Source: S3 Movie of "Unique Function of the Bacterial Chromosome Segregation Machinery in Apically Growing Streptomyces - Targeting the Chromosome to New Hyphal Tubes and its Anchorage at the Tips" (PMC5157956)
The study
The authors label chromosomal replication origin regions (oriC) in living vegetative hyphae, which grow at their tips, branch and hold many chromosome copies. They ask how chromosomes are distributed during growth and what the segregation proteins ParA and ParB do there.

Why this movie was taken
It follows oriC and the replication machinery in a strain lacking ParA (ΔparA FROS dnaN-egfp, AK123), for comparison with a strain that has ParA. Red is TetR-mCherry bound to a tetO array inserted about 29 kb from oriC, so red foci mark oriC regions. Green is DnaN-EGFP, a replisome component, so green foci mark replisomes. Grey is the transmitted-light (DIC) image showing the hyphae. Single merged panel, 12 frames; the methods give one image every 10 min, at 30 °C. No clock or scale bar is visible in the frames supplied.

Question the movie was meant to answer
In a hypha without ParA, where are the oriC and replisome signals relative to each other and to the hyphal tip, and how do their number and positions change over time, if at all?

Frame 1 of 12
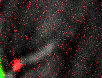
A vegetative hypha of Streptomyces is a long shared compartment that lengthens only at its tip, where the polarity protein DivIVA organises wall synthesis, while chromosomes replicate behind it and are rarely separated by cross-walls. Newly made length therefore has to be supplied with DNA. In other work, ParB binds parS sites near oriC to form a large complex, and ParA, an ATPase recruited to the tip by the polar protein Scy (PMC3718342), is linked to positioning it. This hypha lacks ParA, so the movie tests whether the leading oriC still keeps pace with the tip and where replication takes place.

At the start, the hypha shows in DIC as a pale filament that fades out in mid-field. That could be its growing tip, or the place where it leaves the focal plane, so the tip is not located. One strong TetR-mCherry focus marks an oriC region well back along it, about six hyphal widths behind the fade-out, and may hold several unresolved origins. DnaN-EGFP, the sliding clamp, gathers still farther from the tip, cut off by the field edge, so at least one replisome is probably active there. The stretch ahead has no distinct focus of either kind; the scattered single-pixel mCherry signal also lies outside the hypha and is noise. One frame cannot tell whether this gap reflects ParA loss or recent tip growth.

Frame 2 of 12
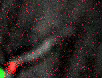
Ten minutes on, the leading oriC has slipped back along the hypha by about half a hyphal width. The TetR-mCherry focus now sits lower on the bend it occupied before, leaving the apical stretch without a resolved origin. The filament itself shifted sideways and slightly the other way, so drift does not explain the retreat; constrained wandering of the chromosome does, and a step this small is not evidence of active backward transport. DnaN-EGFP at the field edge stays behind oriC.

Persisting DnaN suggests that the same replication round continues, as expected when copying a chromosome takes far longer than one interval. The oriC signal now has a weak shoulder on its tipward side, about a third as bright as the main focus and stronger than noise patches off the hypha. It could be an origin lying slightly forward or a loosened part of the same region, but it has not separated. The visible filament has not lengthened, and its end is too faint to place. This fits an oriC not held close to the tip without ParA, but one interval cannot separate that from slow growth.

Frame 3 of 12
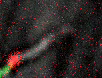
The leading oriC region has moved tipward by about one hyphal width, more than recovering the backward step of the previous interval. The filament drifted the opposite way over the same ten minutes, so the oriC region really changed its place inside the hypha. One step this size is still within what constrained wandering of a chromosome could give, so it cannot be called directed transport. The focus looks broader but has not split, so origin duplication cannot be inferred.

The replisome signal has changed more. DnaN-EGFP, compact at the field edge before, is now a dimmer streak reaching the rear margin of oriC, where the two signals slightly overlap. Clamps are probably spread over more DNA, or replisomes have separated or begun near this origin; a focus shift could contribute. Replication still lies behind oriC, and the stretch ahead still lacks either focus.

The filament can now be followed faintly past its apparent end, as a pale line carrying on in the same direction. The hypha therefore probably continues out of focus, and the fade-out is not a secure tip.

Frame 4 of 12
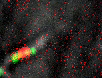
The replication machinery now lies on both sides of the oriC region. One compact DnaN-EGFP focus sits just tipward of the TetR-mCherry signal, a second overlaps its rear margin about three hyphal widths behind the first, and a third signal remains at the field edge. A new round may have started here: *Streptomyces* chromosomes are known to replicate in both directions from a central oriC, so two sister replisomes moving apart could flank it. In E. coli and B. subtilis, however, sister replisomes stay close together for most of replication and separate only transiently (PMC5293282). Replisomes on neighbouring chromosomes, or clamps coming into focus, are therefore at least as likely.

The oriC signal has stretched along the hypha, as expected if duplicated origins are beginning to separate, but it has not resolved into two foci. Its centre has also moved tipward by nearly two hyphal widths, the largest step so far, while the visible filament has not lengthened and its own drift was slightly backward. So origin DNA can shift forward inside the hypha without ParA, perhaps through chromosome replication and rearrangement. The stretch ahead still lacks a distinct focus.

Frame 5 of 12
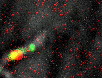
The oriC region has fallen back from the tip while the leading replisome has held its place. The TetR-mCherry signal has retreated by a little under one hyphal width and become more compact, opening a gap behind the tipward DnaN-EGFP focus, which has hardly moved along the hypha. Drift of the whole hypha therefore cannot explain the retreat. About half of the last interval's forward shift is lost, and oriC still lies ahead of where it was before that shift. Without ParA, this origin region is probably not anchored near the tip, though uneven fading or defocus of a duplicated origin could also shift the signal's centre.

DnaN now overlaps much of oriC, with a faint bridge toward the leading focus. Clamps are probably active near the origin and on DNA farther forward, but the two foci could belong to one chromosome or to neighbours. The oriC stretching seen earlier has not become two separate foci, which weakens the suggestion of separating origins. DnaN at the field edge is almost gone from view, mainly because the hypha has drifted so that this rear stretch is leaving the field; it says little about replication there. The visible filament has not lengthened.

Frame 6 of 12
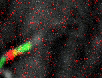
The replication machinery has separated from the core of the oriC region and now lies mainly on either side of it. DnaN-EGFP, which covered much of the TetR-mCherry focus ten minutes ago, now meets only its tipward margin and continues forward as a broad streak, while a second DnaN signal has appeared behind oriC, close to the field edge. That stretch was in view and empty in the last frame, so clamps have moved or gathered there. Forks moving outward from a recently fired origin would give this arrangement, but clamps on neighbouring chromosomes, or DNA rearranging past the origin, could too.

The oriC focus lies a little farther back, by less than half a hyphal width. The hypha drifted mainly sideways and the leading DnaN edge kept its place along it, so this small retreat belongs to the origin region itself. The origin signal trails tipward without resolving into two foci. Replisomes, rather than oriC, lead toward the tip in this ParA-less hypha, with no visible extension.

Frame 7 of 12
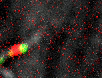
The oriC region and the leading replisome have closed up on each other. The TetR-mCherry signal has moved tipward and the front edge of DnaN-EGFP has drawn back, while the pale apical filament has hardly shifted. Opposite movements cannot come from drift, so the DNA and its replication machinery have probably rearranged inside the hypha. The outward spread of forks suggested in the last note is therefore not sustained.

DnaN has condensed from a streak into a compact focus overlapping oriC's tipward margin, with a weaker overlap at its rear. Clamps may have gathered on less DNA, or some may have unloaded. The signal at the field edge has dimmed again, as it did before.

The oriC signal is larger and more intense, which could mean duplicated origins lying unresolved together, but sharper focus would do the same. Like the earlier forward shift, which reversed, this one shows that oriC can move without ParA. The replisome still leads, and no tip extension is clear.

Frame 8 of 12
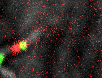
The leading replisome and the front of the oriC region now occupy the same stretch of hypha. TetR-mCherry covers most of the leading DnaN-EGFP focus, which it met only at its rear margin before. The whole hypha has shifted slightly sideways, but the replisome has hardly moved along it, while the oriC region, rear margin included, has advanced by most of a hyphal width. The overlap therefore comes from origin DNA moving up to the replisome, not only from an extension of its front, and it is the second forward step in a row without ParA. Most of the oriC signal still lies behind the replisome. It remains one continuous region but has become dimmer and ragged, so duplicated origins starting to spread, uneven focus and fading are all possible.

The weaker DnaN overlap behind oriC has gone, perhaps because those clamps unloaded or moved away. DnaN at the field edge has brightened although less of the rear hypha is in view; more clamps or better focus could do this, so it is poor evidence of new replication. The replisome's lead over oriC has nearly closed, so that ordering is not fixed. The apical stretch still lacks a distinct focus, with no visible extension.

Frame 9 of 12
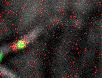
The replisome now sits within the oriC region instead of ahead of it. The compact DnaN-EGFP focus lies between two parts of the remaining TetR-mCherry signal: a shrunken, dimmer mass behind and a weaker patch just ahead, about one and a half hyphal widths apart. The tipward patch is brighter than any noise patch off the hypha, so it is probably origin DNA. This could be newly copied origins moving apart around active replication machinery. The total oriC signal has fallen to less than half, though, and defocus or bleaching of one origin mass would also leave a ragged remnant, so duplication is not shown.

The leading DnaN focus has kept its place along the hypha, and its persistence suggests replication continues here without ParA. DnaN at the field edge has shrunk and dimmed, at least partly because that stretch of hypha is drifting out of view. Replisome and oriC probably remain close neighbours that rearrange locally. The apical hypha is clearer in DIC, but its end still cannot be placed, so growth cannot be measured.

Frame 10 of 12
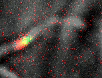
The leading replisome is again at the tipward side of the oriC region, so its position within the origin signal was transient. DnaN-EGFP has moved forward by about one hyphal width and overlaps the front of a TetR-mCherry mass that is once more strong and elongated. That recovery argues against bleaching as the cause of the dim, ragged signal ten minutes ago; a change of focus is more likely. The mass now covers the place where the weak tipward patch lay, so the patch may have been its front part seen out of focus, or a second origin now merged into view. The mass may hold several origins, but shows no resolved split.

DnaN at the field edge has disappeared. The bend of the hypha where it lay has drifted out of the field, so this is no sign that replication ended there.

The hypha can now be followed well beyond its earlier apparent end, toward a pale swelling. This stretch follows the faint line seen at 20 min, and the image has gained contrast overall, so it is existing hypha coming into focus rather than ten minutes of growth. The stretch without a distinct origin is therefore longer than it looked. The swelling lies where a broad pale band meets the hypha, so it is probably a crossing with another hypha and not the tip.

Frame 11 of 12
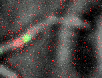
The replisome and the main oriC mass have moved partly apart, with the replisome in front. DnaN-EGFP has condensed into a bright, compact focus that touches only the front of a dimmer TetR-mCherry mass, whereas ten minutes ago it overlapped much of that mass's front. The replisome has advanced by only about half a hyphal width, and the main oriC mass has kept its place, so much of the loss of overlap comes from weaker oriC signal beneath the replisome. Origin DNA may have rearranged, but defocus could contribute.

A weak TetR-mCherry patch lies in the hypha just tipward of the replisome, only slightly above the strongest noise. A patch in the same order was seen at 80 min, but this one lies more than one hyphal width farther along, as the replisome does. It could be a second origin moving ahead with the replisome, or a different weak signal. Faint DnaN shows again at the field edge.

The hypha still reaches toward the swelling without a distinct origin in that stretch. The pale band is clearer and runs past the swelling on both sides, so another hypha probably crosses here. A thin pale process continues beyond the crossing and looks longer than before. It could be this hypha's tip, but the crossing hypha and changing focus prevent tracing it, so growth is not shown.

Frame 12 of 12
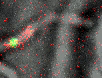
The order along the hypha has reversed: the strongest oriC signal now lies nearest the tip and the main replisome sits behind it. TetR-mCherry is concentrated where the weak tipward patch was, now well above the noise, making that patch credible as an origin region. Weaker oriC signal remains around DnaN-EGFP and behind it. The two oriC peaks lie about three hyphal widths apart, and the trail joining them falls to less than half of either peak. Two origin regions are therefore likely, but neither a duplication nor the separation itself was caught.

The compact DnaN focus lies at the rear of the former main oriC mass, about two hyphal widths behind the leading replisome of ten minutes ago. That replisome may have moved back, or its clamps may have unloaded while others gathered at the rear origin; ten-minute sampling cannot tell. Hyphal drift is too small to explain the reversal. A DnaN speck at the leading oriC could be a new replisome, but is very weak.

Over the movie, oriC and replisomes stay close yet exchange order. With the filament as reference, the main oriC region advanced about three hyphal widths over the first 90 min, with backward steps, and the leading oriC signal now lies about five widths ahead of its start. So origin DNA does progress tipward without ParA. The stretch toward the crossing, at least four widths long, still lacks a distinct origin. This fits loss of ParA-dependent positioning, but without a measurable tip it does not prove it.

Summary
*Streptomyces* hyphae grow at the tip and hold many chromosomes in shared cytoplasm; in other work, ParA helps link ParB-bound oriC regions to the tip. In this ΔparA hypha, TetR-mCherry marks one oriC region at 0 min, with DnaN-EGFP behind it at the field edge. By 30 min oriC has moved forward and DnaN flanks it, possibly a new replication round. oriC then falls back, while the leading replisome keeps its place. From 60 min oriC closes up on the replisome, and at 80 min DnaN sits within a weaker oriC signal. At 90–100 min the replisome leads again; by 110 min the strongest oriC signal lies tipward of the main replisome.

The whole hypha drifts steadily through the field, which hides part of oriC's movement. Measured against the filament, the main oriC region advances about three hyphal widths by 90 min, in forward and backward steps, and the leading oriC signal ends about five widths ahead of its start. The in-focus part of the hypha does not lengthen. The stretch that appears late is existing hypha coming into focus, so tip extension could not be measured.

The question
The movie answers partly. oriC and replisomes usually lie side by side or overlap, but their order changes: DnaN trails at frame 1, flanks oriC at frame 4, leads at frame 7, sits within oriC at frame 9 and mainly trails at frame 12. Distinct DnaN signals vary between about one and three; those at the field edge are lost largely because the hypha drifts out of view. oriC is mostly one region; tipward patches appear at frames 9 and 11, at different places, and by frame 12 two peaks about three widths apart are likely origins. A hyphal stretch without distinct oriC lies ahead throughout, still at least four widths at the end. The tip is never secure, so its distance from oriC is unmeasured. In the study's ParA-positive movie (S2), the tip is visible and extends three to four hyphal widths every 10 min, oriC follows it at about three to eight widths and leads the replisome from 30 min on. Here the order is less stable, but one hypha of each strain cannot assign that to ParA.

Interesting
1. DnaN flanks oriC at frame 4. Sister replisomes may be separating from a fired origin, or neighbouring chromosomes may be replicating. In E. coli and B. subtilis sister replisomes mostly stay together (PMC5293282), so confidence in the first reading is low. Faster three-dimensional imaging with a second locus label could distinguish these.

2. A replisome stays near oriC from 30 to 110 min, although forks should copy away from it. Replicating DNA may stay folded near its origin, or successive rounds may start there. Proximity is fairly certain, its cause is not. Labelling distant chromosome arms, or blocking new initiation with a conditional dnaA allele, would test this.

3. oriC advances without ParA, through hypha that is not visibly lengthening. Replication, chromosome rearrangement or cytoplasmic flow could move it; the last jump may instead be signal shifting between two origins. Confidence in net advance is good, in mechanism low. Tracking many hyphae against a membrane or DivIVA tip marker, with and without replication inhibitors and in ParA-positive controls, would separate them.

